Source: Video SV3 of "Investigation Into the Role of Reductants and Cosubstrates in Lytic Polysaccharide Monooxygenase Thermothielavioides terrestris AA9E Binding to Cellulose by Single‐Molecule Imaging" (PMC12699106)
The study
The authors use single-molecule TIRF microscopy to watch a fungal cellulose-oxidising copper enzyme, TtAA9E, on highly ordered algal (Cladophora) cellulose fibrils, and test how reductants, cosubstrates and copper affect its binding. There are no cells.

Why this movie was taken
It is the third step of a sequential experiment in one field of view at pH 5: oxygen-scavenging buffer alone (glucose oxidase/catalase plus Trolox), then 1 mM gallic acid added, then 2 mM ascorbic acid added (this movie). The single grey channel is Cy5 fluorescence on the enzyme (50–100 pM typical); the cellulose, settled on the coverslip, is not itself labelled. TIRF lights only a roughly 50 µm wide area next to the glass. Images were taken at 1 frame per s; the matching figure averages 108 frames, but this compressed file has 27, so its frame interval is uncertain. No clock or scale bar is printed.

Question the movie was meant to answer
How does the labelled enzyme bind to the cellulose fibrils once ascorbic acid is present, and does this change over time?

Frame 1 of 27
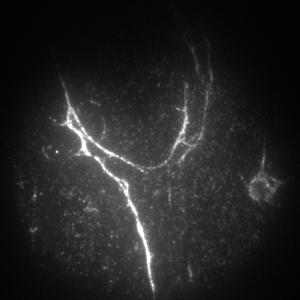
The enzyme TtAA9E, a fungal lytic polysaccharide monooxygenase, already coats the cellulose heavily, and the unlabelled fibrils are visible only because Cy5-tagged enzyme sits along them. From other work, AA9 enzymes use a flat face, with a copper ion held by two histidines, to dock on crystalline cellulose. A reductant converts Cu(II) to Cu(I), a form that generally binds cellulose more tightly. Oxygen or hydrogen peroxide then drives oxidative chain cleavage. Here ascorbic acid joins gallic acid as an electron donor, while glucose oxidase and catalase should keep both cosubstrates scarce, so the movie probes mainly how reduction affects binding, with little cleavage expected.

Enzyme forms nearly continuous lines on the branching main fibrils, with beads along the thinner curved strand that are probably single molecules or small clusters. The thickest stretches and junctions carry most signal, probably because bundled fibrils offer more binding surface. Fibrils near the field's edge look fainter partly because illumination falls off there. Scattered spots between fibrils are probably enzyme on the glass or on small cellulose fragments, so binding strongly favours cellulose but is not exclusive to it. One frame cannot separate long-lived binding from rapid exchange, nor ascorbate's contribution from enzyme bound in the earlier steps.

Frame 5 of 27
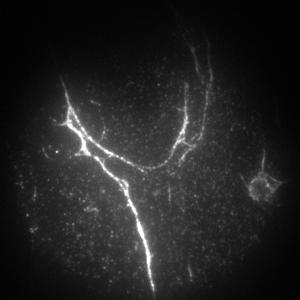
Bound TtAA9E stays largely in place on the cellulose over these frames, while a few molecules arrive or are lost. The main fibrils keep the same near-continuous coating, and many beads on the curved strand hold their positions. This favours binding that outlasts several frames over wholesale exchange, although rapid refilling of the same favoured sites could look similar. Tight docking of the reduced Cu(I) enzyme would fit, but without the earlier steps this movie cannot credit it to ascorbate.

Turnover shows at sparsely occupied places. The short twig on the upper arm of the curved strand loses much of its signal from the third frame on, and a bright spot on a small isolated fibril at the field's edge fades, leaving a faint line. Enzyme probably dissociated there, but Cy5 bleaching or blinking would look the same. Nearby, a new spot appears by the fourth frame and remains, probably an enzyme landing from solution. No fibril visibly breaks or thins.

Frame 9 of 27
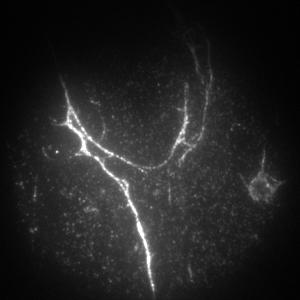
TtAA9E keeps its hold on the cellulose while the labelled coating thins very slightly, to about 4% below frame 1 on the main fibrils. The same junctions stay densely covered and many beads on the curved strand persist, extending the earlier evidence for long residence or reuse of favoured sites. If loss and arrival are both occurring on the crowded bundles they nearly balance, with a stretch of the left-hand junction brightening from the seventh frame, but overlapping molecules would hide most exchange.

Sparse sites reveal more. On the thin fibril inside the curve, the strongest bead stays bound, and the short streak above it also holds. Turnover is on the glass: the spot that arrived near the field's edge in the last interval decays away after about four frames, while another spot inside the curve strengthens to a peak in the eighth frame and is still present in the ninth. These are probably enzymes touching the glass or cellulose fragments briefly, although Cy5 entering or leaving a dark state would look the same. The bright point on the ring-shaped tangle keeps a steady signal, so it belongs with the long-lived population. No fibril visibly breaks, but nanometre-scale cleavage would be invisible here.

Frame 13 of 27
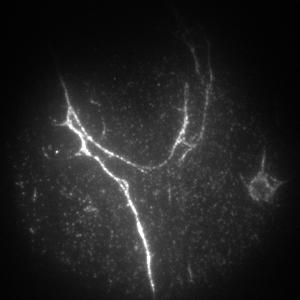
TtAA9E keeps most of its hold on the cellulose, and its labelled coating continues a slow, steady thinning that began at the start, now about 7% below frame 1 on the main fibrils. The loss is clearest along the curved strand and the thick lower bundle, while the outer strand has barely changed. Slow net dissociation could cause this, as could gradual Cy5 bleaching, and a long-lived bound population still fits best.

Single sites change more abruptly. One of the paired spots near the field's edge falls sharply over the tenth to twelfth frames while its partner stays, as expected if enzyme left or one dye went dark. The bright point on the ring-shaped tangle loses about a quarter of its signal over the last two frames but stays far brighter than its surroundings, perhaps because one of several labelled molecules was lost. Two new spots reach full brightness near the end of the interval, one near the field's edge and one beside the patch of cellulose next to the lower bundle, probably enzymes landing from solution. The bright spot inside the small loop beside the main junction persists. TtAA9E therefore shows a range of apparent dwell times, perhaps reflecting different docking sites or copper states, which Cy5 cannot distinguish.

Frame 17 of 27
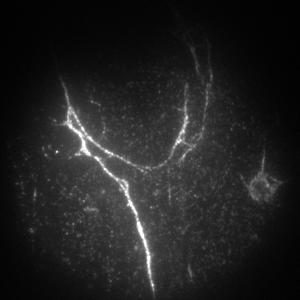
TtAA9E stays bound along the main cellulose fibrils, where the junctions and many beads on the curved strand keep their places. The bright spot inside the small loop beside the main junction also persists, making it one of the longest-lasting signals in the movie, although an aggregate or a multiply labelled enzyme could behave the same way. The slow thinning continues, to about 10% below frame 1 on the main fibrils.

Sparse sites again show turnover in both directions. On the thin fibril inside the curve, the lower stretch between the strongest bead and the main strand loses about half its signal in the latest frame, while the bead itself dims but remains, so part of the bound enzyme has probably left, or its Cy5 has gone dark. A bead on the strand rising from the left-hand junction drops by about a third in one frame and stays low. The spot that had just landed beside the patch next to the lower bundle is gone after about two frames, while the patch keeps its total signal. New signal appears on the glass beyond that patch in the sixteenth frame, and a site on the main fibril below the junction brightens and stays bright, probably by new binding. The fibrils keep their paths, with no visible sign of cleavage.

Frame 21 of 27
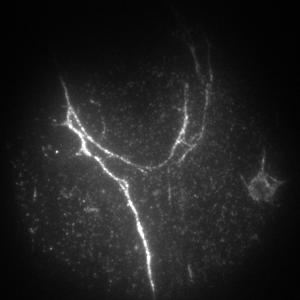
TtAA9E remains on the cellulose through another interval with only a small net loss, so most of the labelled population is still either tightly held or replaced at the same sites. The main bundle, its junctions and many beads on the curved strand keep their pattern, and the persistent spot in the small loop is still bound. The patch beside the lower bundle also holds its signal, so enzyme on that probable cellulose fragment seems stable or is replaced as fast as it leaves.

The slow decline continues, to about 12% below frame 1 on the main fibrils, and the ring-shaped tangle dims along with the bundles. The twig on the upper arm and the strong bead on the thin fibril inside the curve do not weaken further. Gradual Cy5 bleaching remains an alternative to net dissociation even with oxygen scavenging, and ascorbate itself may alter Cy5 photophysics. Exchange is clearest on the glass. The spot near the field's edge that landed around the thirteenth frame disappears in one step at the eighteenth, a stay of about five frames, and a new bright spot to the side of the lower bundle appears only in the latest frame, probably an enzyme landing from solution.

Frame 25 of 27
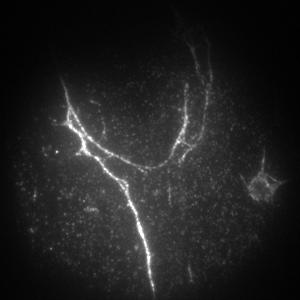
TtAA9E still holds the main fibrils and their junctions, so the pattern of occupied sites has outlasted nearly the whole movie. The slow thinning of the coating pauses, with the main fibrils still about 12% below frame 1, as they were four frames ago. On the thin fibril inside the curve the strongest bead regains its early brightness, so its earlier dimming was not lasting bleaching of the whole site.

Small redistributions show that exchange goes on within this stable pattern. The spot that landed beside the lower bundle in the last interval is still bound, five frames after it appeared. Two other spots on the glass are lost around the twenty-second and twenty-third frames, one beyond the patch and one near the lower edge of the field, and the first flashes back briefly in the latest frame, either rebinding or a blinking Cy5. The faint strand bridging the curved fibril and the main bundle, which was clear at the start and faded by the middle of the movie, becomes easier to trace again in the last two frames, probably because a few enzymes landed on cellulose already there. The short side branch at the base of the right-hand arm also looks more beaded toward its free end. The spot in the small loop persists. No fibril visibly breaks.

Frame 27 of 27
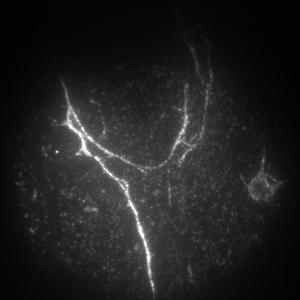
TtAA9E ends the movie still bound along the main fibrils and their junctions, though the slow thinning resumes and the coating finishes about 14% below frame 1. The spot in the small loop persists. On the short twig of the upper arm, which lost signal at its tip and base early on, the outermost part becomes easier to trace over the last two frames, while a bead near its middle stayed bound throughout. The cellulose therefore remained, and a few enzymes probably bound along it, although Cy5 returning from a dark state could look the same. The early losses at tip and base have not clearly reversed.

On the glass beside the lower bundle, the bright spot that had been bound for five frames disappears in one step and another appears in the last frame, probably arrival and departure of single enzymes.

Overall, the movie supports a long-lived or continually refilled population on the bundles and visible turnover at sparse sites, with a slight, steady decline. In the earlier steps on the same cellulose, without reductant and then with gallic acid, enzyme formed only separate beads on fewer fibrils amid similarly bright spots on the glass. Binding to cellulose is therefore much denser in this step, consistent with ascorbate promoting it, although elapsed time, added enzyme or fibrils settling closer to the glass could contribute.

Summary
TtAA9E is a copper enzyme that docks on crystalline cellulose. In another fungal AA9, reducing the copper with ascorbate raised both affinity and binding capacity for cellulose [PMC5798298]; oxygen or peroxide then allows chain cleavage. Here gallic and ascorbic acid supply electrons while oxygen scavenging should keep cosubstrates scarce. At frame 1, enzyme already coats the bundled fibrils and junctions almost continuously, with beads along the curved strand. This pattern persists to frame 27, probably about 27 s at 1 frame per s or about 108 s if the file samples the full series. The coating thins steadily from the start, ending about 14% lower on the main fibrils, through net dissociation or Cy5 bleaching. Single sites change abruptly: the upper-arm twig loses its tip and base signal at frames 3 to 4, the lower stretch of the thin fibril inside the curve dims at frame 17, and spots on the glass come and go, two of them staying about five frames. No fibril visibly breaks, though nanometre-scale cleavage would be invisible.

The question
The movie answers this largely. With ascorbic acid present, TtAA9E binds densely and preferentially along cellulose, most heavily on bundles and junctions, with sparse signal on the glass (frames 1 to 27). The pattern is stable, with a slow decline (about 7% by frame 13, 12% by frame 21, 14% by frame 27) and visible turnover at sparse sites. No increase occurs during the movie, so any gain in binding came before it. The earlier movies of the same cellulose support such a gain: enzyme accumulates without reductant and stays roughly level in gallic acid, but only as separate beads, whereas here the bundles outshine the glass spots several-fold and more fibrils are traced. This is consistent with ascorbate promoting binding, but time, enzyme supply and fibril height also differ between steps, and display scaling is unknown. Long residence and rapid refilling cannot be separated on crowded bundles, and the uncertain frame interval prevents dwell times in seconds.

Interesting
First, the spot within the small loop beside the main junction keeps its full signal throughout while the bundles dim. It could be an aggregate, a multiply labelled enzyme or a site that is constantly refilled. Its persistence is certain, its cause is not. Counting photobleaching steps would help separate these.

Second, several faint structures lose and regain signal: the bridge between the curved fibril and the main bundle fades by about frame 12 and returns at frames 23 to 25, and the outer twig is easier to trace at frames 26 and 27. Enzyme may have rebound to cellulose that never left, but a loosely attached fibril could move relative to the evanescent field, or Cy5 could blink. I am moderately confident of the changes and unsure of the cause. Labelling the cellulose in a second channel would test this.

Third, the net decline is larger on the densely coated fibrils (about 11 to 18% by the last three frames) than on the isolated patch or the thin fibril inside the curve, which show no clear net loss by then. Long-held enzyme on bundles may bleach in place while sparse sites are refreshed from solution, though haze around bundles complicates the comparison. My confidence is low. Varying the laser exposure, or chasing with unlabelled enzyme, and comparing loss between bundles and thin fibrils would test it.

